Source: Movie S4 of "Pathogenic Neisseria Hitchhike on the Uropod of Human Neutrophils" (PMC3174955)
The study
The authors add Neisseria gonorrhoeae or N. meningitidis to neutrophils (PMNs) freshly isolated from human blood and use live imaging, electron microscopy and bacterial mutants to study how the two interact. A polarized, crawling PMN has a front (pseudopod) and a rear (uropod).

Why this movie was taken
It belongs to the part where PMNs meet bacteria already bound to host epithelium. Piliated wild-type N. meningitidis FAM20 were first allowed to form microcolonies (clusters of bacteria) and adhere to FaDu cells, a human pharyngeal epithelial line; unbound bacteria were washed away and PMNs were added (after one hour according to the caption, 90 minutes according to the methods). Single-panel DIC (transmitted light, no fluorescent markers), 63x objective, one image every 5 s. The printed clock runs from 00:00 to 09:55 (min:s) and gives time within the recording, not time since infection. No scale bar is given.

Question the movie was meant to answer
How do a PMN and a bacterial microcolony on an epithelial cell behave towards each other over about 10 min, in position, contact and movement?

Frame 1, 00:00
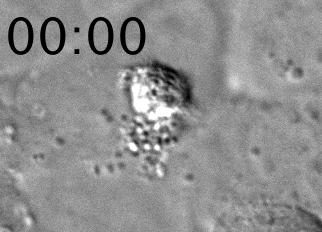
A human neutrophil is already touching a meningococcal microcolony on the surface of a pharyngeal epithelial cell. The flat FaDu cells form the low-contrast floor, and the thick, granular, steep-sided cell is the PMN. The cobbled cluster along one side of it is the microcolony, made of many individually resolved cocci. Single cocci and pairs, the usual diplococcal form of *Neisseria*, lie on the epithelium nearby, probably bacteria that adhered outside the cluster.

In other work, type IV pili hold such colonies together and attach them to host cells, and their retraction generates pulling force. A crawling neutrophil pushes out an actin-rich pseudopod in front and contracts its uropod behind with myosin. It normally senses bacterial products, moves toward them and engulfs what it can. Here it meets a target that is both anchored to epithelium and clustered into a mass a good fraction of its own size. The PMN might engulf the colony, pass over it, or pull it off and carry it along, as pili could bind the PMN too.

Most of the colony still lies outside the cell body, though DIC cannot show whether some cocci are beneath or inside it. The PMN is compact, and one still frame does not reveal which end is pseudopod or uropod.

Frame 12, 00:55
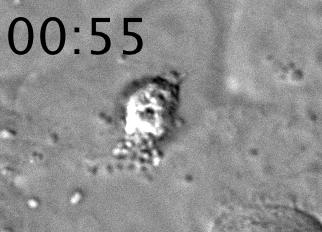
The neutrophil keeps contact with the microcolony while its cortex remodels within seconds, without settling into a stable front and rear. It draws out into a wedge by 00:10, then extends a lobe on the side away from the colony at 00:20-00:35. By 00:45 it has pulled that lobe in and rounded up, and by 00:55 its body has shifted toward the bacteria. Probably actin-driven protrusions form in competing directions and collapse under myosin contraction; the small knobbly tip now opposite the colony could be a uropod, but it is too recent to say.

The colony's far edge stays close to the neighbouring adherent cocci, so the colony has not been carried off and probably remains anchored to the FaDu cell. Less of it is exposed now because the PMN covers its near side. That could mean crawling over it, pressing it together or starting to engulf it; DIC cannot separate these, and pili pulling on the PMN could also help close the gap.

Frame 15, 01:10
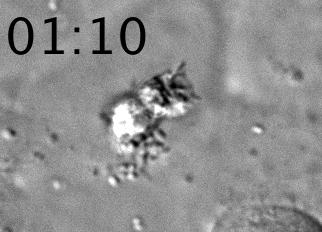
The neutrophil now polarizes more clearly, but it stretches across the colony's flank instead of engulfing it. The small knobbly tip opposite the bacteria broadens within 15 s into a ridged, spiky sheet that advances over the epithelium. That makes my tentative uropod reading unlikely: it behaves more like a ruffling pseudopod, probably driven by branched actin, although retraction fibres could account for some of the spikes. The thick granular body shifts the other way, reaching a lone adherent diplococcus by about 01:00, and by 01:10 a waist separates it from the new lobe.

This two-way stretch suggests that one part of the cell is trying to leave while another is held, perhaps by pili or by its own adhesion to the colony. The cocci against the PMN have rearranged into a looser cluster, drawn slightly toward the cell, while the outlying row stays near its original place. The PMN may therefore be starting to pull the colony apart, but no detachment or uptake is visible.

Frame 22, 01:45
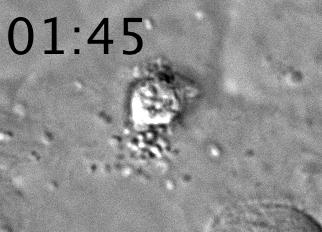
The neutrophil resolves its two-way stretch by moving into its new front. Between 01:10 and 01:20 the granular body drains through the waist into the ruffled lobe, leaving a narrowing tail on the colony. By 01:30 that tail has been drawn in and the cell has rounded up. Myosin contraction at this temporary rear probably drives the recoil. The lone diplococcus it had reached stays behind in place, neither ingested nor dislodged.

The move does not become an escape. The spiky pseudopod shrinks by 01:45 while a new knobbly protrusion forms on the side opposite the colony, and the cell body stalls with its near edge still against the bacteria. Uncovered cocci look spread out at 01:30, then gather into a tighter block against the PMN by 01:40. Pilus retraction or cell traction could do this, although focus may contribute. The outlying row hardly moves, so my suggestion that the colony was being pulled apart is weakened; it still seems anchored to the epithelium.

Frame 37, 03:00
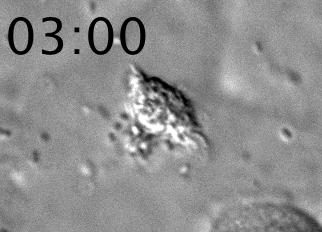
The neutrophil makes another failed departure, and this time the colony deforms with it. By 02:00-02:10 its granular body has spread onto the cocci while the ruffled pseudopod swings sideways over the epithelium. At 02:20 the body has moved into that front, leaving a narrow tail on the colony, which is drawn out into a strand behind it. This suggests a load-bearing link, perhaps pili bound to the PMN.

The cell then repolarizes. A protrusion rises away from the bacteria at 02:30-02:40 and granular cytoplasm fills it by 02:45, drawing the cell into a long wedge. By 02:50-03:00 a sheet also extends from the other end along the colony's flank, partly bracketing it.

Meanwhile the strand shortens, and by 02:50 the visible cocci form a compact block against the PMN, as PMN traction or pilus retraction could produce. The outlying row is hardly visible, but it faded abruptly at 01:55 together with isolated cocci far from the PMN, so the focus has moved above the epithelium. Its fading is therefore no evidence that the colony's anchored margin was pulled in, and cocci lower in the colony may be hidden too. The lone diplococcus stays put. Uptake is still not demonstrable.

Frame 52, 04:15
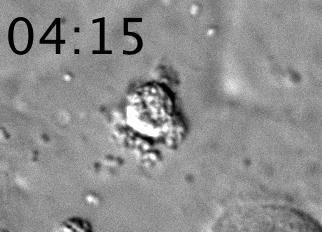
The neutrophil makes another excursion and returns, ending with bacteria gathered along its near side. By 03:20-03:25 it has rounded up and pushed a ruffled pseudopod away from the colony, which lies beside it as a loose fan of cocci. That front collapses: by 03:40 a lobe bulges from a different flank, by 03:50 the cell is a wedge pressed against the colony, and by 04:00 it is round again. Rapid switching of actin-rich fronts, with adhesion to the bacteria limiting escape, would fit. A new knob is already growing opposite the colony at 04:10-04:15.

By 04:15 the body has moved back toward the colony, and cobbled material curves around that side like a partial collar, reaching the lone diplococcus. Some may be PMN ruffle rather than cocci. Bacteria may be clinging to the surface as the cell pushes in, but uptake remains unproven.

The outlying row comes back into focus at 03:05 at its original site and stays there to 04:15. These cocci were never pulled in, so the PMN deforms the colony without dislodging its adherent outliers. Another steep-sided cell, probably a second PMN, is entering the field.

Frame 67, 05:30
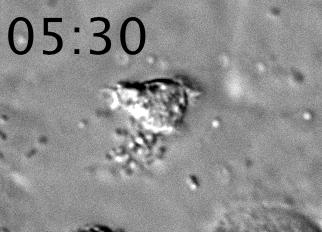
The neutrophil makes another directed attempt to leave, then loses its single front while still in contact with the colony. By 04:30 a spiky pseudopod, about a cell body long, reaches away from the bacteria, and by 04:40 the granular body has moved into it. The advance stops there. By 04:50 the front has collapsed into a broad dome, and by 05:20-05:30 pointed protrusions pull out on two opposite flanks, probably competing actin-driven fronts that leave little net movement.

The cocci gathered along its near side at 04:15 trail out behind as a loose, granular tongue by 04:40, filling the gap as the PMN shifts, then contract into a shorter cluster by 05:30. A deformable colony, linked by pili to the cell as well as to epithelium, would explain this. The collar therefore was not a stable engulfing cup; many cocci remain outside, though some uptake cannot be excluded.

The lone diplococcus swivels on its site at 04:25 and the PMN's edge reaches it at 04:50, yet it is neither carried off nor engulfed. The probable second PMN skirts the field without approaching.

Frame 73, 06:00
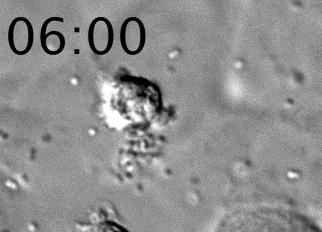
The neutrophil resolves its two competing fronts in favour of one, then collapses that one too, never losing the colony. Both ends spread until 05:40-05:45, stretching the cell into a broad band across the colony's edge. One end then keeps its spiky, sheet-like margin while the other narrows into a tail by 05:55. Within 5 s the body rounds up, leaving a small knob where the tail was. Probably the stronger actin front suppressed its rival and myosin contracted the loser.

The colony narrows from a broad cluster into a column beneath the cell, still touching it and trailing scattered cocci. Pilus links to both PMN and epithelium could draw it out this way, but no detachment of the mass or uptake is visible.

The surviving front spreads toward the lone diplococcus, which is still on its site at 05:45. The PMN's edge meets it at 05:50 and covers it by 05:55-06:00. Whether the pair is overrun, bound or taken up cannot be seen. The probable second PMN now pushes a ruffled protrusion into the field.

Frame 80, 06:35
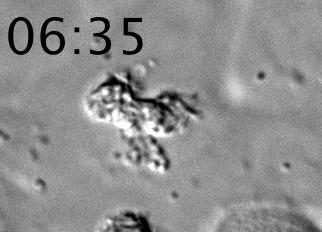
The neutrophil fails to keep the polarity it had just chosen and splits into competing fronts again, still joined to the colony. It stays compact until 06:10, with short projections touching both sides of the bacterial column. By 06:20 a ruffled sheet spreads from the flank that carried the small tail remnant, so that region was not a lasting uropod. By 06:25 the cell is three-armed: one lobe away from the bacteria, the ruffled front, and a part resting on the colony. The third arm then withdraws, leaving two lobes bent around a saddle by 06:35. Probably separate actin networks pull against each other, so the cell stretches without leaving.

The colony is partly covered at 06:20, then re-emerges as a compact stalk hanging from mid-cell. The covering was therefore transient, not completed uptake of the mass, although the focus lies above the epithelium from 06:10 and hides the lowest cocci. The stalk's free end has swung sideways, and a few nearby cocci shift the same way, which suggests looser attachment to epithelium there, though fluid flow could contribute.

The probable second PMN extends a ruffled front toward the colony's free end by 06:10, then rounds up and draws back without reaching it.

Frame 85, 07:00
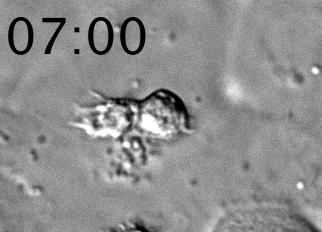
The neutrophil reverses which lobe is active while its middle pinches in over the colony. Between 06:35 and 06:45 the saddle sharpens into a deep cleft between two rounded lobes, right where the bacterial stalk joins. Opposing traction by the lobes, cortical contraction and tethering by the cocci could all contribute. This is not cell division, since mature neutrophils do not divide; two overlapping cells are unlikely given the continuous body seen before.

The ruffled front then thins and is gone by 06:55, leaving that lobe a smooth dome. The opposite lobe pushes a ragged margin outward from 06:45 and by 07:00 ends in long, thin spikes. Their outward extension favours a new pseudopod over retraction fibres, and the cleft's outline grows shallower as this lobe stretches.

The colony narrows to a strand by 06:45-06:50, then appears as a broader fan, its free end swinging back beneath the cleft. Part of that broadening comes from the focus returning to the epithelium at 06:55, but the mass stays joined beneath the cleft without separating or being visibly engulfed. The probable second PMN draws back to the edge of the field.

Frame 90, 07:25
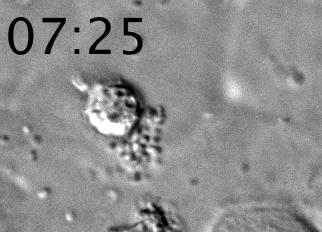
The neutrophil resolves its split by emptying one lobe into the other, again ending rounded against the colony. The spiky lobe keeps its ruffled front and enlarges, while the smooth lobe shrinks from 07:10 and carries a small terminal knob, uropod-like, at 07:15-07:20. Within the next 5 s that lobe is gone, a slow drain ending in a fast recoil, probably driven by myosin squeezing cytoplasm through the cleft. The cleft therefore acted as a waist between a winning front and a temporary rear. The front does not carry the cell much further: by 07:25 its spikes have shrunk to one short projection.

Where the lost lobe lay, individually resolved cocci now line the PMN's trailing side. They were either beneath that lobe or dragged along as it recoiled, so at least this part of the colony was covered rather than ingested. The cluster broadens but stays attached.

The probable second PMN returns from the edge of the field, and its ruffled protrusion extends toward the colony's free end without touching it.

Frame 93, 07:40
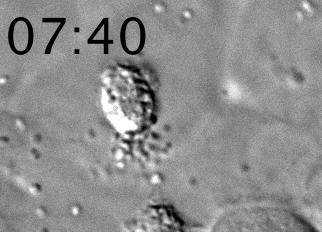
The neutrophil revives the front that seemed to be failing at 07:25 and becomes a single elongated cell, with the colony held at its trailing end. The lone projection lengthens by 07:30, and by 07:35 granular cytoplasm has filled in behind it. By 07:40 the leading end has turned and shows a faint thin margin on its far flank, probably renewed actin assembly steering the front. The rear edge barely advances, so this is mostly stretching and pivoting rather than departure, as expected if the rear is tethered.

The cocci that lined the PMN's flank are no longer seen there, because the body now occupies that site. They were covered, swept rearward or perhaps taken up; the dark knob at the rear corner could be attached bacteria or a small uropod. The remaining cocci splay from the rear as a looser, shorter fan, so the colony still deforms without separating as a mass.

The probable second PMN retracts its side extension and rounds up, still not touching the colony.

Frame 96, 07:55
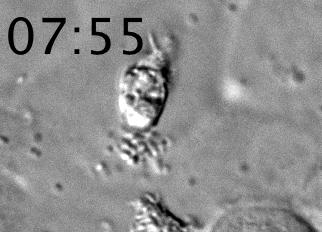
The neutrophil turns the faint margin of 07:40 into a new pseudopod and begins to follow it, with the colony trailing behind. The thin veil widens by 07:45, thickens into a ruffle beyond the leading end by 07:50, and by 07:55 carries a long spike, probably bundled actin within or above a branched-actin sheet. The granular body swings toward this front and its rear edge advances slightly, but little granular cytoplasm has entered the protrusion.

The cocci shift sideways with the rear and stay close against it, gathering from a splayed fan into a more continuous cluster. This fits pilus links that transmit the cell's movement to the colony. The dark rear knob flattens into the cell's edge by 07:55, favouring a small uropod remnant over bound bacteria.

As the body swings away it uncovers the site of the lone diplococcus, which is empty by 07:55 while adherent pairs farther off remain. The PMN may have taken it up, dislodged it or swept it into the colony. Round inclusions appear in the body, but they could be granules, nuclear lobes or phagosomes. The probable second PMN extends a spiky front from 07:45 and moves closer to the colony's free end, without visible contact.

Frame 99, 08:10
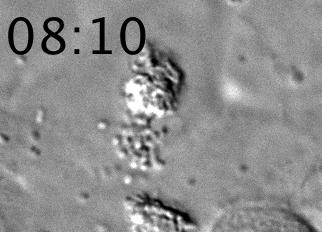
The neutrophil gives its new front a broad base and then pulls its rear in behind it, moving a short way from the colony without breaking contact. The pseudopod spreads from the leading end down one flank, becoming a thick ruffled sheet by 08:05 while the rear tapers toward the bacteria. Within the next 5 s the granular body shortens and rounds against that sheet, a slow spread followed by a quick recoil that probably reflects branched-actin growth and then myosin contraction at the rear.

A short, narrow bridge now joins the body to the main cluster. It could be a membrane tether, a uropod remnant or cocci held by pili. The colony loosens and lags, with its far margin following only slightly by 08:10, as expected of a compliant link under load. Many cocci remain individually visible outside the cell.

Isolated bacteria nearby change position between frames, so some are probably unattached. The probable second PMN broadens its front but still does not touch the colony.

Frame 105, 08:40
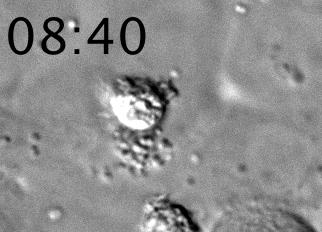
The neutrophil fails to turn its new front into a departure and falls back onto the colony. The thick ruffle gives way by 08:20-08:25 to a thin, folded veil reaching away from the bacteria, while the granular body stays behind as a smooth-backed teardrop. The veil fades by 08:30 and is gone by 08:35. The body then shortens, and its rear edge moves toward the cocci, most clearly by 08:40. Probably the lamella lost adhesion or actin support, and cortical contraction, perhaps helped by pilus pulling, brought the cell back.

The bridge seen at 08:10 is lost as the gap closes. A few cocci held by pili would fit, but a retracted tether is not excluded. The colony stays near its site and broadens against the PMN, so this time the cell did most of the moving. Many cocci remain outside, with no clear uptake.

By 08:40 a faint veil spreads from one flank and a ragged knob projects from the opposite one, suggesting polarity is open again. The probable second PMN narrows its front without touching the colony.

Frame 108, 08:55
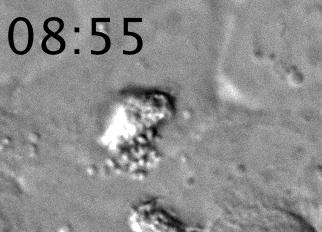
The neutrophil resolves its open polarity in favour of the veiled flank and now advances alongside the colony instead of away from it. By 08:45 that veil has thickened into a spiky protrusion beside the cocci, while the opposite knob is still ragged. By 08:50 the body is a wedge between the two, and by 08:55 the knob has been absorbed into a smooth, rounded edge and the new front has broadened into a lobe. Probably branched actin drives the winning side while cortical contraction suppresses the loser.

The body's far edge has moved toward the bacteria, and the lobe now lies along one side of the colony, with cocci packed into the concave side of the cell. This resembles the partial bracketing at 03:00 and could be early engulfment, but many cocci remain resolved outside. The colony's free margin barely moves while its unbracketed side shifts toward the lobe, consistent with pilus links or PMN traction.

The probable second PMN shifts sideways without touching the colony.

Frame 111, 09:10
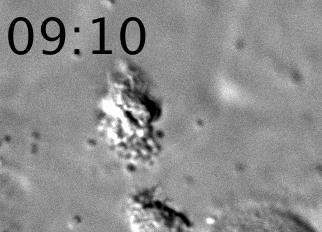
The neutrophil abandons its advance alongside the colony and re-polarizes away from it, with the bacteria again at its rear. By 09:00 the lobe that had bracketed the cocci has lost its smooth outline, and cobbled material lies along that side. The granular body sits beyond it, so the bracketing was transient rather than a completed engulfing cup. A faint veil with one spike appears opposite the colony at 09:05 and by 09:10 has grown into a tall, ridged pseudopod, probably fast branched-actin assembly. A small ragged projection on another flank becomes smooth, as if losing to this front.

The granular body has not yet followed, and its rear stays against the cocci. The colony broadens across that rear and its margin draws in slightly by 09:10, consistent with pilus links or PMN traction. The cobbled material is probably cocci uncovered as the lobe withdrew, but a focus shift after 08:55 leaves ruffles or some uptake possible. The probable second PMN keeps a ragged front facing the colony, still without visible contact.

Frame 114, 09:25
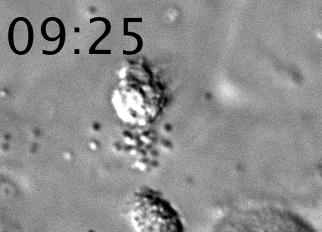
The neutrophil follows its new pseudopod this time, pulling its rear up toward the front and leaving the colony almost uncovered. By 09:15 granular cytoplasm has thickened the base of the ridged protrusion and the bulge on one flank then flattens. The rear tapers toward the cocci at 09:20 and rounds up by 09:25. The leading tip barely advances, so this is mainly rear retraction, probably by myosin, against a stalled actin front.

The cobbled flank seen at 09:10 becomes continuous granular body by 09:15, so at least part of it was probably ruffled PMN surface rather than uncovered cocci.

The colony does not follow as a mass. It gathers into a short block at 09:20, then loosens into a column of resolved cocci, with only a narrow gap or faint contact at the PMN's rear by 09:25. Pili too fine to see could still bridge it, so detachment is not established. A round dark inclusion at 09:15-09:20 could be a vacuole or a coccus on or inside the PMN.

The probable second PMN shortens its ragged front without reaching the colony.

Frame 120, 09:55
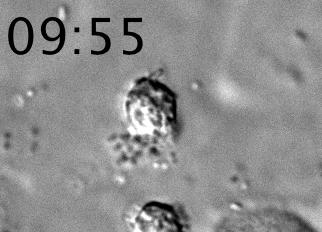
The neutrophil fails once more to leave, and falls back onto the colony. Its stalled front shrinks by 09:30 as a faint veil opens on one flank; by 09:35 granular cytoplasm has filled this into a pointed lobe. The lobe shortens from 09:40 and is nearly gone by 09:50, leaving a rounded cell with a thin projection opposite the bacteria, perhaps a retraction fibre. Probably a new actin front won briefly, then lost to cortical contraction.

The gap of 09:25 closes by 09:40, and by 09:55 the body has moved back against the cocci. Adherent pairs nearby stay put, so this is not drift. The return favours a persistent link, perhaps pili, over detachment, though renewed attraction could also explain it. The colony, a column at 09:25, now forms a short, broad block, with many cocci still outside and no clear uptake.

The probable second PMN loses its ragged front and draws back without touching the colony. Across the recording, the first PMN changes fronts repeatedly and deforms the colony, but neither visibly engulfs it whole nor carries it away.

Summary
A human neutrophil stays engaged with a meningococcal microcolony on pharyngeal epithelium for nearly 10 min, through repeated attempts to polarize that never become lasting migration. Contact exists at 00:00. The PMN then extends ruffled or spiky fronts, mostly away from the bacteria or along their flank, moves granular cytoplasm into them and rounds up again (01:10-01:45, 04:30-04:50, 09:00-09:55). When polarity is clearest (04:30, 07:55, 09:20), the colony lies at the trailing side, where a uropod would form. Branched actin probably builds these fronts and myosin contraction collapses the losing ends, as RhoA and myosin retract the uropod in mouse neutrophils (PMC3808352). Sometimes two fronts compete, most strikingly around 07:00, when two lobes are separated by a cleft above the colony.

The colony behaves as a soft, cohesive mass: it trails out as a loose tongue (04:40), then shortens into a broader cluster (05:30), and a column at 09:25 becomes a block at 09:55. Type IV pili linking bacteria to each other, epithelium and perhaps PMN would explain this, but are not visible. Focus leaves the epithelium at 01:55-03:00 and again at 06:10-06:50, so the colony's outline then is less certain. A probable second PMN approaches repeatedly without visibly touching the colony.

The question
The movie answers this partly. Position is clear: comparing 00:00 with 09:55, PMN and colony remain side by side, the PMN displaced by less than half its diameter, despite vigorous movement. Contact is near-continuous, with 08:10 and 09:25 the weakest moments; the returns by 08:40 and 09:55 favour a persistent link, although renewed attraction is possible. Movement is partly coupled: the colony deforms as the PMN moves (02:20, 04:40-05:30, 07:25-08:10), but is not carried away, and the row of adherent cocci beside it is back at its original site when focus returns at 03:05. In a companion recording from the same study (Movie S5) a PMN does pull a colony away at its rear, so failure here is not a general rule. Many cocci remain outside throughout, so the colony is not engulfed whole. DIC cannot exclude uptake of some bacteria, show pili, or identify which partner generates the pull.

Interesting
1. PMN polarity repeatedly collapses, often within a minute. A tether may limit front persistence, or bacterial signals from one side may destabilize polarity. The behaviour is clear, the cause uncertain. Compare PMNs with and without colonies, and with non-piliated or retraction-deficient (*pilT*) bacteria, using actin and myosin reporters.

2. The colony stretches and re-gathers without breaking up as a mass, best seen at steady focus at 04:40-05:30. This suggests viscoelastic cohesion, perhaps maintained by pilus retraction, which PilT powers (PMC4449605). I am fairly confident of the deformation, less so of elasticity, because PMN coverage varies. Test with fluorescent bacteria in 3D, micropipette pulling and *pilT* mutants.

3. The PMN touches a lone adherent diplococcus at 01:00 and 04:50 and each time leaves it in place. It covers the pair at 05:50-06:00, and when the site is uncovered by 07:55 the pair is gone. Brief contact may be too little for capture and longer coverage enough, but dislodgement is equally possible. This is one pair, so confidence is low. Follow contact duration and uptake for single pairs and clusters, using inside/outside staining.

